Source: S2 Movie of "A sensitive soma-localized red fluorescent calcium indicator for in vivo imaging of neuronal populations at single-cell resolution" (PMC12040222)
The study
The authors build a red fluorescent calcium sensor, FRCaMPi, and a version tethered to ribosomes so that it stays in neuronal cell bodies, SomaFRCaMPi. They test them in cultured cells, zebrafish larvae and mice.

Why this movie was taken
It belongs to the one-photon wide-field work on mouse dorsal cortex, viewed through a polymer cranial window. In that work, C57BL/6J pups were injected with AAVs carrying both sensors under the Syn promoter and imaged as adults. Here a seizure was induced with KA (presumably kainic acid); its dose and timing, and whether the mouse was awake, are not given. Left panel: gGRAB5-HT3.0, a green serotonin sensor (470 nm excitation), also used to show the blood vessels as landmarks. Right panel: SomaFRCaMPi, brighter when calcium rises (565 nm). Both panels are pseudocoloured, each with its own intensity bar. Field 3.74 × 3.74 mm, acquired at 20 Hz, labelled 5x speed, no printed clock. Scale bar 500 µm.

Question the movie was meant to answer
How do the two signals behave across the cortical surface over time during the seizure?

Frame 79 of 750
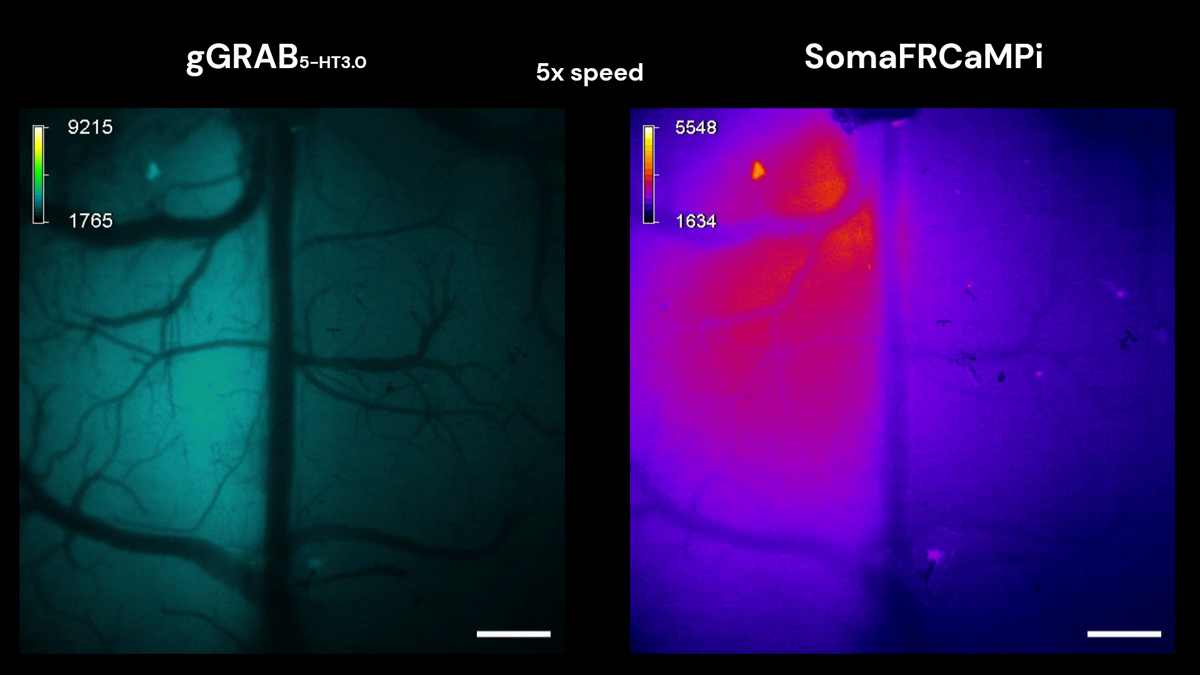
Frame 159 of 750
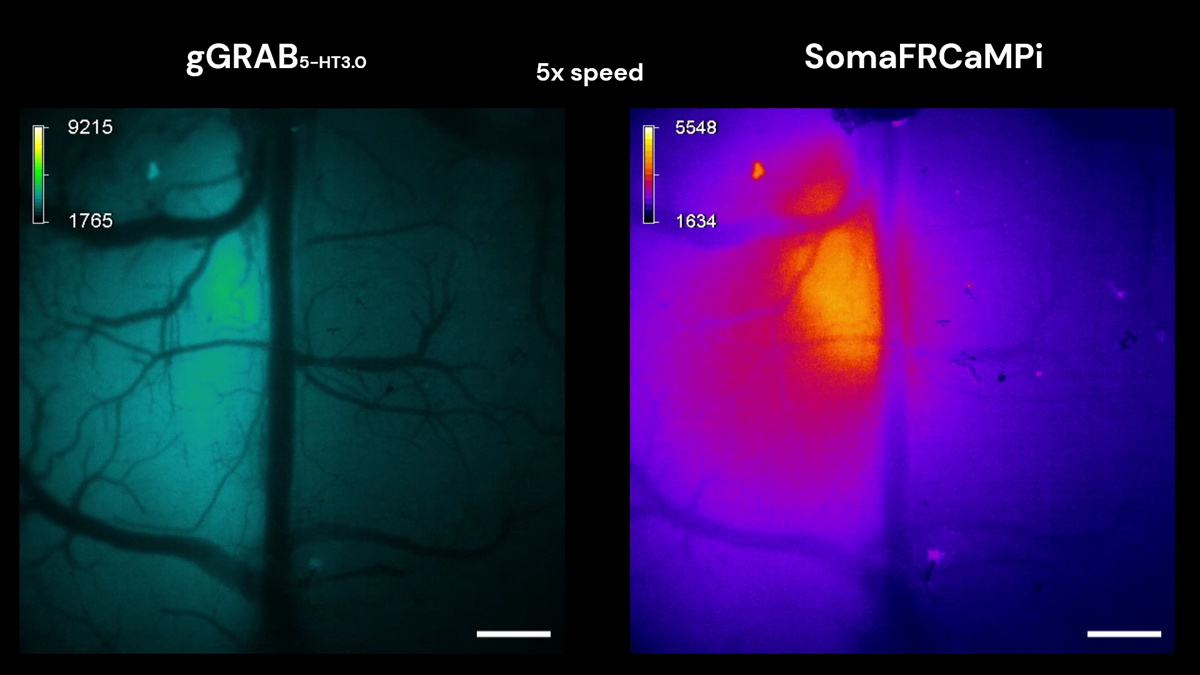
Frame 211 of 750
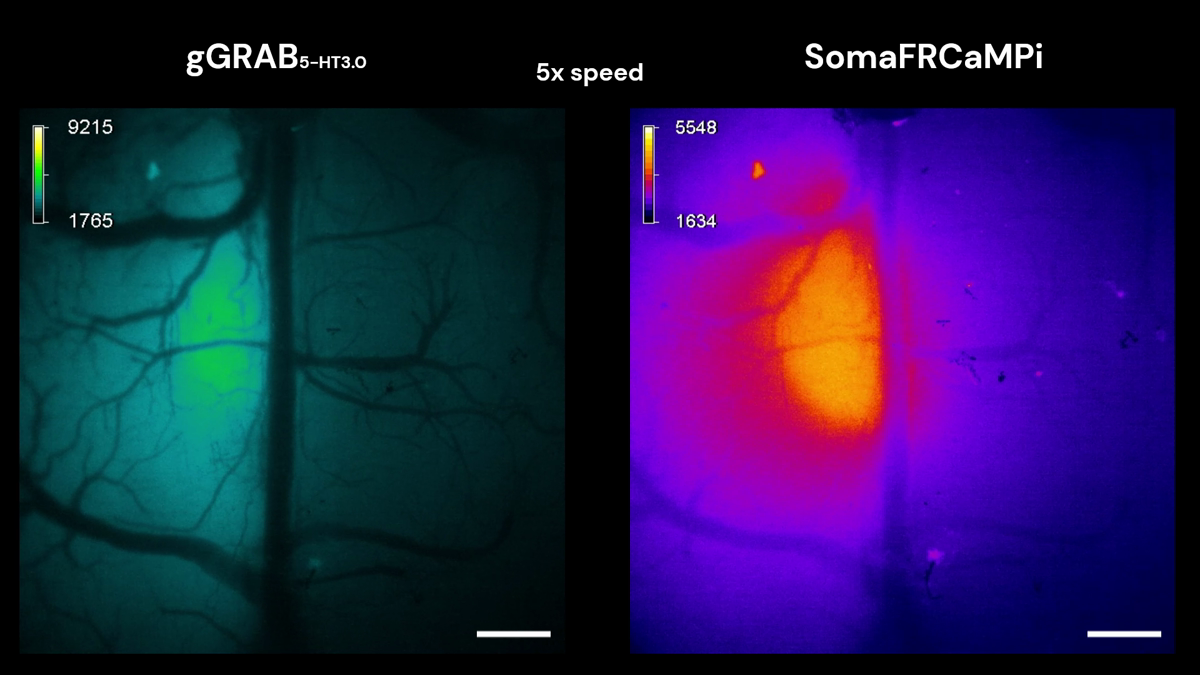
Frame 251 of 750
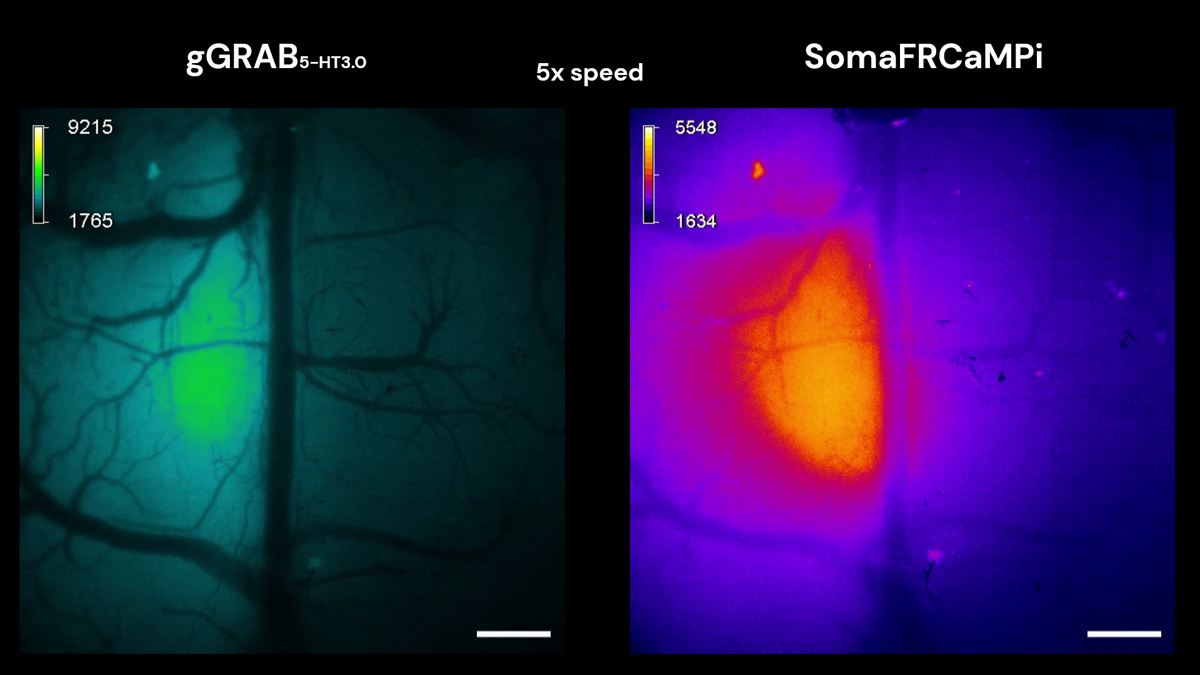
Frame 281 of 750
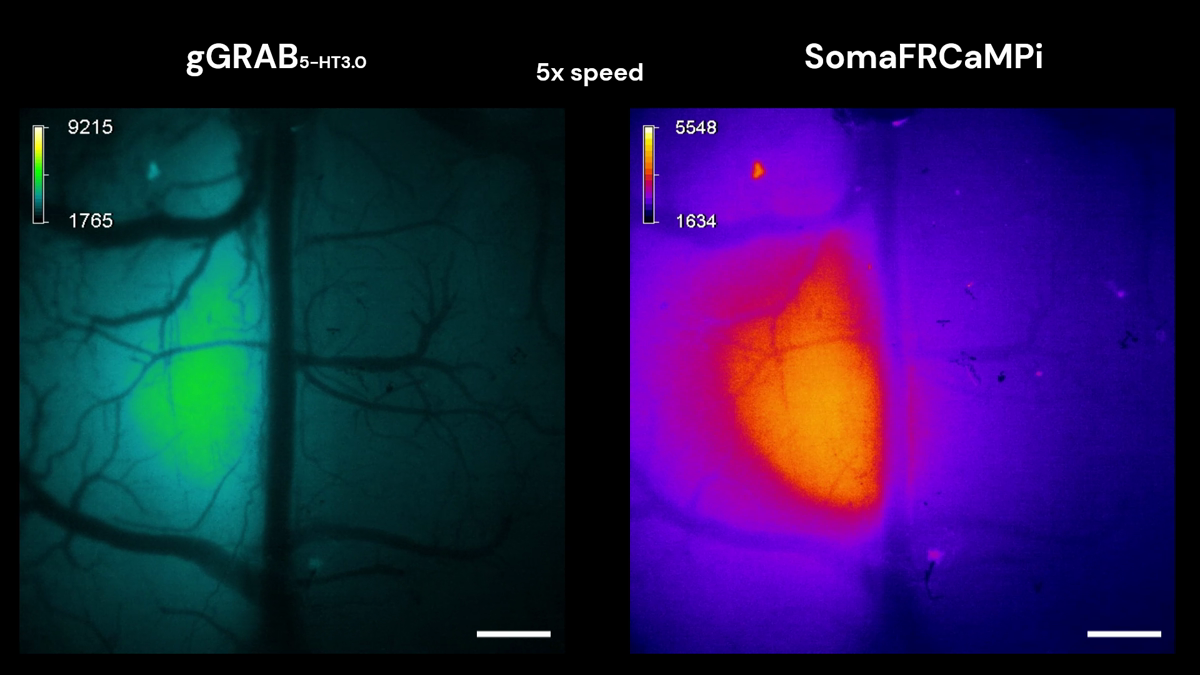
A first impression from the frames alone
A discharging patch is bypassed by the strong wave and keeps bursting next to tissue that goes quiet. Seen: the strong front passes medial to this patch and spreads laterally beyond the branching vein, but never fills the patch. The patch bursts before, during and after the wave. Around frames 364 to 449 it stands out as a bounded island beside recovered medial cortex that joins only weakly. Inference: ongoing discharge may resist invasion, for example through raised inhibition or potassium clearance, or an areal boundary may steer the wave. The same view would then hold a wave-silenced zone and a wave-resistant zone as neighbours.

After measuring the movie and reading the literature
Slow seizure wave skirts the bursting cortex patch
In one filmed seizure in one mouse, a slow, strong calcium wave swept along the brain's midline but barely entered the neighbouring patch where seizure bursts were strongest, and the bursts there carried on, though weaker, as it passed.

What cannot be answered comes first. There is one wave, in one patch, in one mouse, with no electrical recording, no playback rate and no trial without discharge. Why the patch is spared is therefore untested.

A seizure can set off a spreading depolarization (SD), a slow wave in which neurons lose their voltage and then fall silent. Did a bursting patch of cortex escape such a wave, and did its neighbour go quiet?

The escape holds, in 1 of 1 waves. With colours converted back to intensity, the wave raises calcium by 47% in the medial strip and 12% in the patch core. At the same lateral positions further back it reaches 19-30%, against 7-12% in the patch row. The green sensor shows the same gap. Scattered light may supply most of the patch's small rise, though the fit is poor at its lateral end and lag tests leave room for a weak local wave. Of 56 detected bursts, 6 fell while the medial strip was above half its wave maximum. Burst size dropped from 9.5% to 5.9-7.6% during the wave, so the patch was weakened too.

The contrast with a silenced neighbour mostly fails. Relative to the patch, medial bursts were 0.40 before, 0.29 at their lowest and 0.35-0.37 afterwards: a modest dip in a weak signal. The clear effect is on the flanks of the focus, where bursts fall from 0.61 to 0.36 medially and 0.32 below the vein, then return.

Resistance of discharging cortex to SD is established. The nearest paper opened, a rat electrode study, finds SD slower and smaller in the focus and cites blockage by picrotoxin foci in 1975. Here the wave is indeed smaller where earlier bursts were larger, even after correcting for position. But the relation reverses lateral to the patch, where weakly bursting tissue is spared even more, and bursting frontal tissue was invaded. Anatomy or vessels could equally steer the wave, and a layer-restricted wave is possible. I put resistance and anatomy at about 40% each.

The slow front and large plateau fit SD; 3.2 mm/min assumes 30 frames per second. In the text and one-photon figures and supplements opened, the source paper uses this movie only to show expression and vessels. Systemic kainic acid is known to trigger SD in mice, where it stops seizures. What is left as new is a single optical example. The decisive test is to trigger waves in one field with and without local discharge, with depth-resolved DC recording.

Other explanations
1. Areal, vascular or geometric steering (about 40%, as likely as resistance). For: wave favours the midline and fades laterally; far-lateral weakly bursting tissue is spared too; bursting frontal tissue was invaded; border roughly follows the branching vein. Against: the same lateral positions are invaded further back; the wave crosses the vein at its medial end. No mirror test: the opposite hemisphere is dim.
2. Layer-restricted SD in the patch (10-15%). Partial SD with surviving deep activity is published (PMC10676372). One-photon imaging cannot exclude it.
3. Low-amplitude invasion hidden by normalisation or sensor level (5-10%). Against: similar baselines (2749 and 2822), bursts of up to about 12% in the patch, green agrees. Camera offset unknown.
4. Flank burst loss as reduced sensor range during high calcium rather than fewer spikes: not excluded. It is unlikely below the vein, where the wave adds only about 21% (inference).
5. Display artefact, drift, repeated frames (<3%): checks.
6. Lasting silence of the medial strip: not supported.

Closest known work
Nearest: PMC13360997 (passages read), rat cortex with a 4-AP plus gabazine focus and distant KCl-evoked SD. Same: SD slows at, is smaller in and tends to avoid the focus core; activity is suppressed where SD invades. Differs: rat, electrodes, drug-made focus mostly invaded. It cites Bures et al. 1975, 'Blockage of cortical spreading depression by picrotoxin foci of paroxysmal activity', and Maslarova et al. 2011 (not opened). What is left as new: only an optical neuronal-calcium view of the border in a spontaneous kainic-acid-seizure wave in mouse, n=1.
PMC8044138 (passages read): systemic kainic acid seizures in mouse trigger SD, which stops seizures for about 10 min; here the patch keeps discharging.
PMC10676372 (passages read): partial SD, a rival.
PMC13607438 (passages read): some seizures continue despite cortical SD; no map in the passages read.
PMC7393358 (abstract only): uneven SD propagation by cortical region and vessels, supports the anatomical rival.

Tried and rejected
A peak-minus-trough burst map over a 4-sample window suggested strong medial silencing (rank correlation -0.86); part of it came from the wave's slow slope. A symmetric high-pass with regression on the patch and a bootstrap over single bursts leave a modest medial dip and a clear flank dip, both transient. Delayed wave in the patch: lag test favoured 20-60 frames, zero-lag mixing explained most of the core; unresolved in the lateral patch. Burst-versus-wave correlation corrected for position: negative overall, but reversed lateral to the patch and confounded by row, so it does not establish cause. Positive control: midline and posterior tissue gave clear sequential wave onsets. Literature searches found no closer optical case.

